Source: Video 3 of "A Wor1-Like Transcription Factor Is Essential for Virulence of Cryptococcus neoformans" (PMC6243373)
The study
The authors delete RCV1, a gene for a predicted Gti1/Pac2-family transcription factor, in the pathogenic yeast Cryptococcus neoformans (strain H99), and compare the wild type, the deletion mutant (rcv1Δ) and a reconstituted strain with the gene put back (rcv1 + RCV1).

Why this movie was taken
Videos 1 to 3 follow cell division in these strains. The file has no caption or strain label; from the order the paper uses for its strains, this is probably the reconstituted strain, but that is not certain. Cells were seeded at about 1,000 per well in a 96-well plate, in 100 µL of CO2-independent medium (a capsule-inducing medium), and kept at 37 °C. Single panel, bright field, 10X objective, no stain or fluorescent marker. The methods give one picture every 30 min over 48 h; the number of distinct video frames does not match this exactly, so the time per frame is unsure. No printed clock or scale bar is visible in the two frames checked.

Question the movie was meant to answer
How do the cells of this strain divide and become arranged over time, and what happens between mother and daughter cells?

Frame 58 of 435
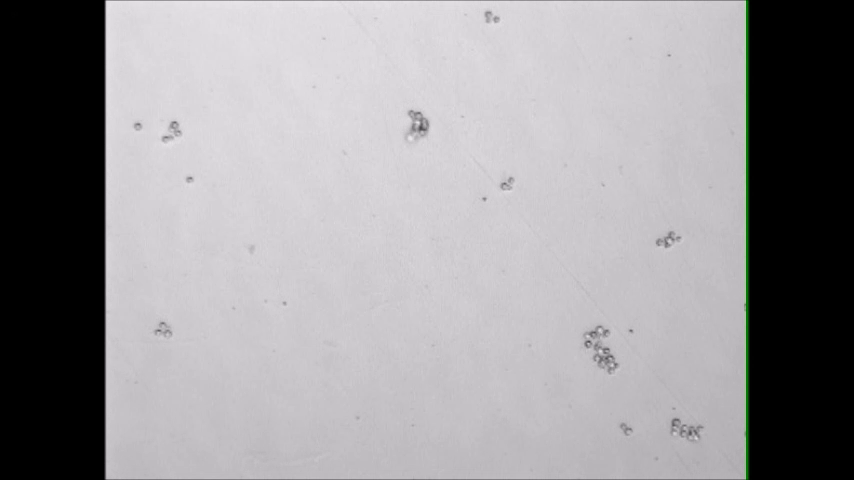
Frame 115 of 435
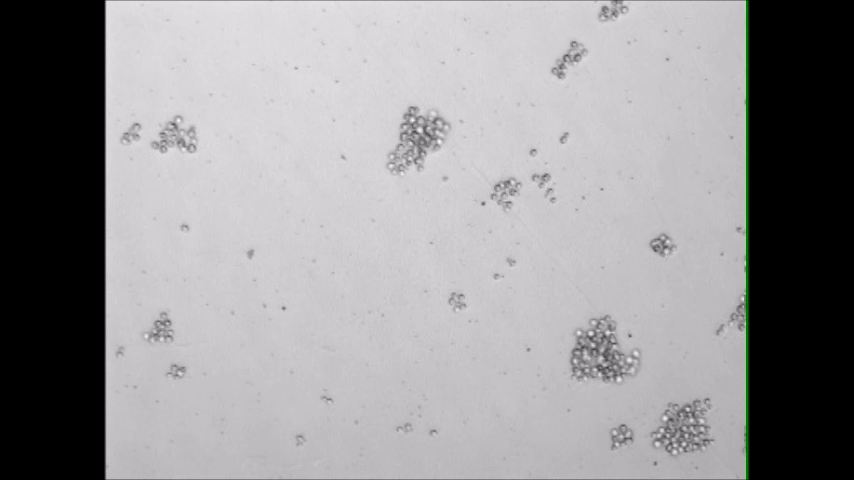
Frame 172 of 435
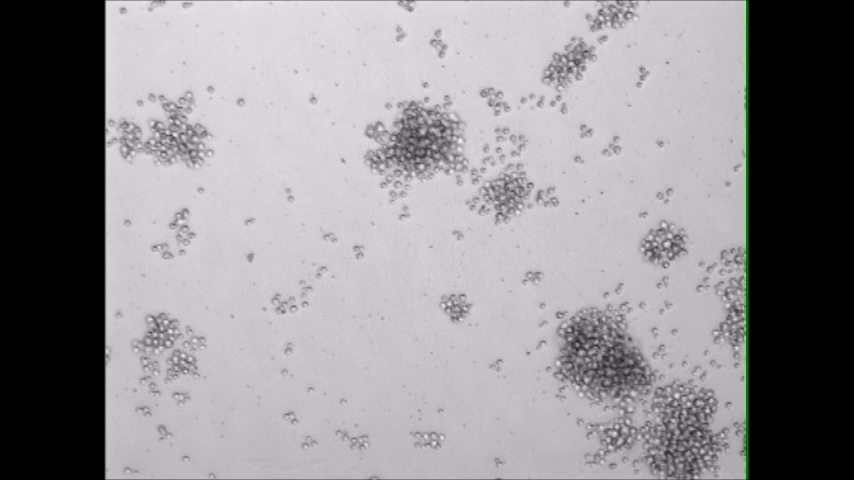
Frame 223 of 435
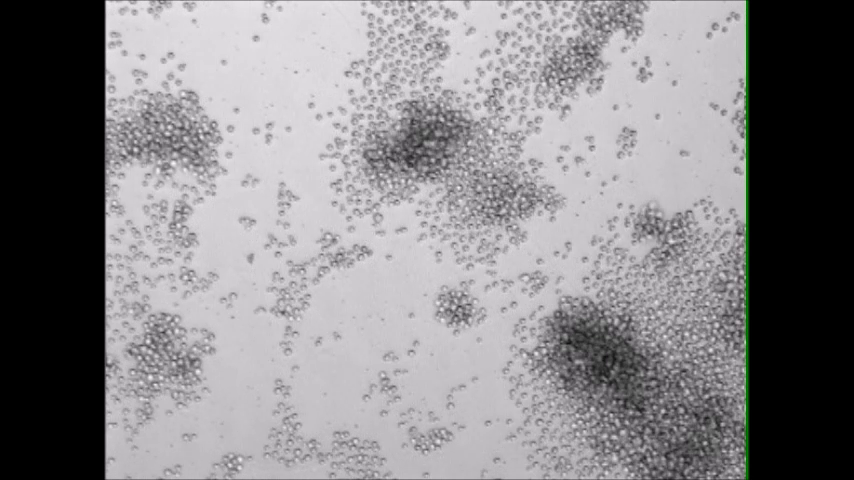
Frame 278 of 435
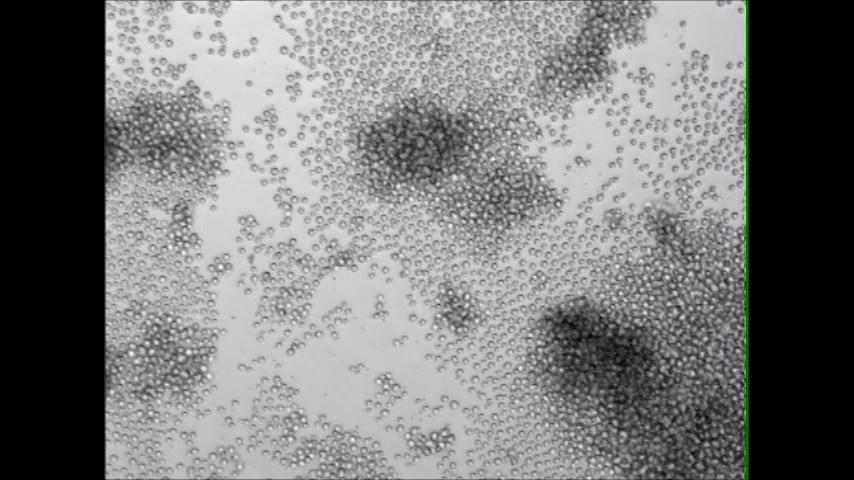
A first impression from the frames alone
Colonies of different size change from retaining daughters to releasing them within one time window. Seen: until about frame 149 most new cells stay packed against their mothers. Between about 149 and 211, halos of separate cells appear around several colonies that are far apart and differ in size. The old piles stay packed to the end. Inference: a shared trigger (time in the capsule-inducing medium, total cell density or a secreted signal) may change how newborn cells separate or repel, rather than each colony shedding once it reaches a critical size. Cells born before the change could keep older, stickier surfaces and remain as the piles. Passing cells that lodge, or simple exponential growth making a constant loss visible, could give the same impression.

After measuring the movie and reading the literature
Halos grow without a clear release switch
Rings of separate yeast cells do appear around several colonies, but new single cells turn up at a roughly constant rate per cell from early in the movie, so a sudden shared switch in how daughters separate is not needed, although cells do gather near the piles somewhat faster than the piles grow.

The first reader saw colonies of different size start shedding daughters in one time window and proposed a shared trigger. The halos are real; a switch is not supported. A gradual change remains open.

What speaks against my reading. Free cells close to piles increase faster than the piles: about 2.5-fold per pile cell in this movie and 3- to 7-fold in Video 1. Clusters of fixed area are looser late than early in both. My first two measures, free-area share and arrivals in empty ground, failed to separate the mutant early on, so I replaced them.

Is there a step? The stricter count of newly appearing free objects gives 2.60, 1.14, 2.07, 1.62, 2.21 and 1.83 per 100 cells per picture in six blocks from frame 35 to 212, during 31-fold growth. No step falls at frame 149. The count mixes released cells with drifters, and undercounted multilayer piles would inflate late rates. The mutant in Video 2 gives 0.42 or less from frame 125 on, so the count can detect weak release.

Is it synchronous? Of 10 measurable colonies, 4 first meet a halo criterion inside frames 149-211, 5 before and 1 after. Passing cells contaminate this criterion. One small colony stays packed across frames 146-200 near a shedding pile and loosens after about 218. In Video 1, one cell is seen leaving a packed colony of about 17 cells near frame 104.

Where do halo cells come from? Consecutive pictures beside one colony show isolated cells and small groups appearing several cell widths away and accumulating. So lodging contributes; its share was not measured. Parentage, capsule spacing and the reason piles persist are untested.

Explanation. Roughly steady release, drift and resettling, with exponential growth making them visible, is most likely (65%). Capsule enlargement or weaker adhesion is the strongest rival (15%) and would explain the looser late clusters; the capsule is invisible here. Separating time, density and size needs conditioned medium, a seeding series and clonal tracking.

Prior knowledge. The source paper already states that wild-type cells detach and solitary cells drift away. A 2017 biofilm study filmed detachment and evenly spaced resettling in this species and found capsule-defective mutants compact. What remains beyond these is a rate estimate from one or two movies, which is of low general interest.

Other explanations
1. Shared time trigger (about 5%). For: 4 of 10 colonies meet the halo criterion inside 149-211; clusters are looser later. Against: 6 of 10 do not; no step in new free cells per cell; a release is seen earlier in Video 1.
2. Density or secreted-signal trigger (about 8%). For: the denser main field makes halos sooner than Video 1, and ring cells per pile cell rise in both. Against: constant loss gives the same order; a small colony near a shedding pile stays packed. Decisive test (conditioned medium, seeding series) cannot be run here.
3. Each colony's own size (about 7%). For: three colonies met the criterion at 35-37 cell-equivalents (frames 158, 173, 218). Against: the criterion is an absolute count, which scales with size under constant loss; other footprints are 15 to 118.
4. Gradual capsule enlargement or weaker adhesion (about 15% as main cause). For: loosening at fixed area in both halo-forming movies, rising ring fraction, and the mutant fails at capsule induction. Against: capsule is invisible here; nearest-neighbour distance is flat at 8.5-9.5 px in main, though mother-bud pairs dominate it; late clusters include settlers.
5. Splice, focus or decoding artefact: rejected; repeats are regular and no step marks the window.

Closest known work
Nearest: PMC5742216 (opened, passages). C. neoformans B3501 biofilm in DMEM at 37 C filmed for 48 h: cells detach 'as microcolonies or as isolated planktonic cells', resettle at a regular distance, and mutants with capsular defects agglomerate into compact clusters. Same: packed clusters, release, spaced resettled cells, compact mutants. Differs: strain, medium, seeding; it places detachment after maturation. Left as new: only a per-cell rate estimate and the fixed-area loosening, both from one or two movies.
PMC6243373 (source, read in passages): detachment and drift stated, no rate.
PMC7957021 (opened, passages): capsule and wall remodelling at bud release; no colony dispersal.
PMC4478440 (opened, passages): review of capsule biophysics; divalent cations aggregate capsule polysaccharide; no colony time-lapse.
PMC8942833 and PMC6222054: search abstracts only; capsule regrowth and buoyancy.

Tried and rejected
Free-area share and far arrivals: early values do not separate the mutant, probably specks; replaced by a stricter count. Whole-cell detection inside piles: misses overlapping cells, so projected area is used and pile cells are undercounted. Nearest-neighbour spacing: flat, dominated by mother-bud pairs. Ring onset per colony: contaminated, and colonies merge later. Clonal following of late founders in Video 1: defeated by drift between pictures. Searches for a separation switch gave no match. Not possible here: dye pulse, conditioned medium, seeding series.

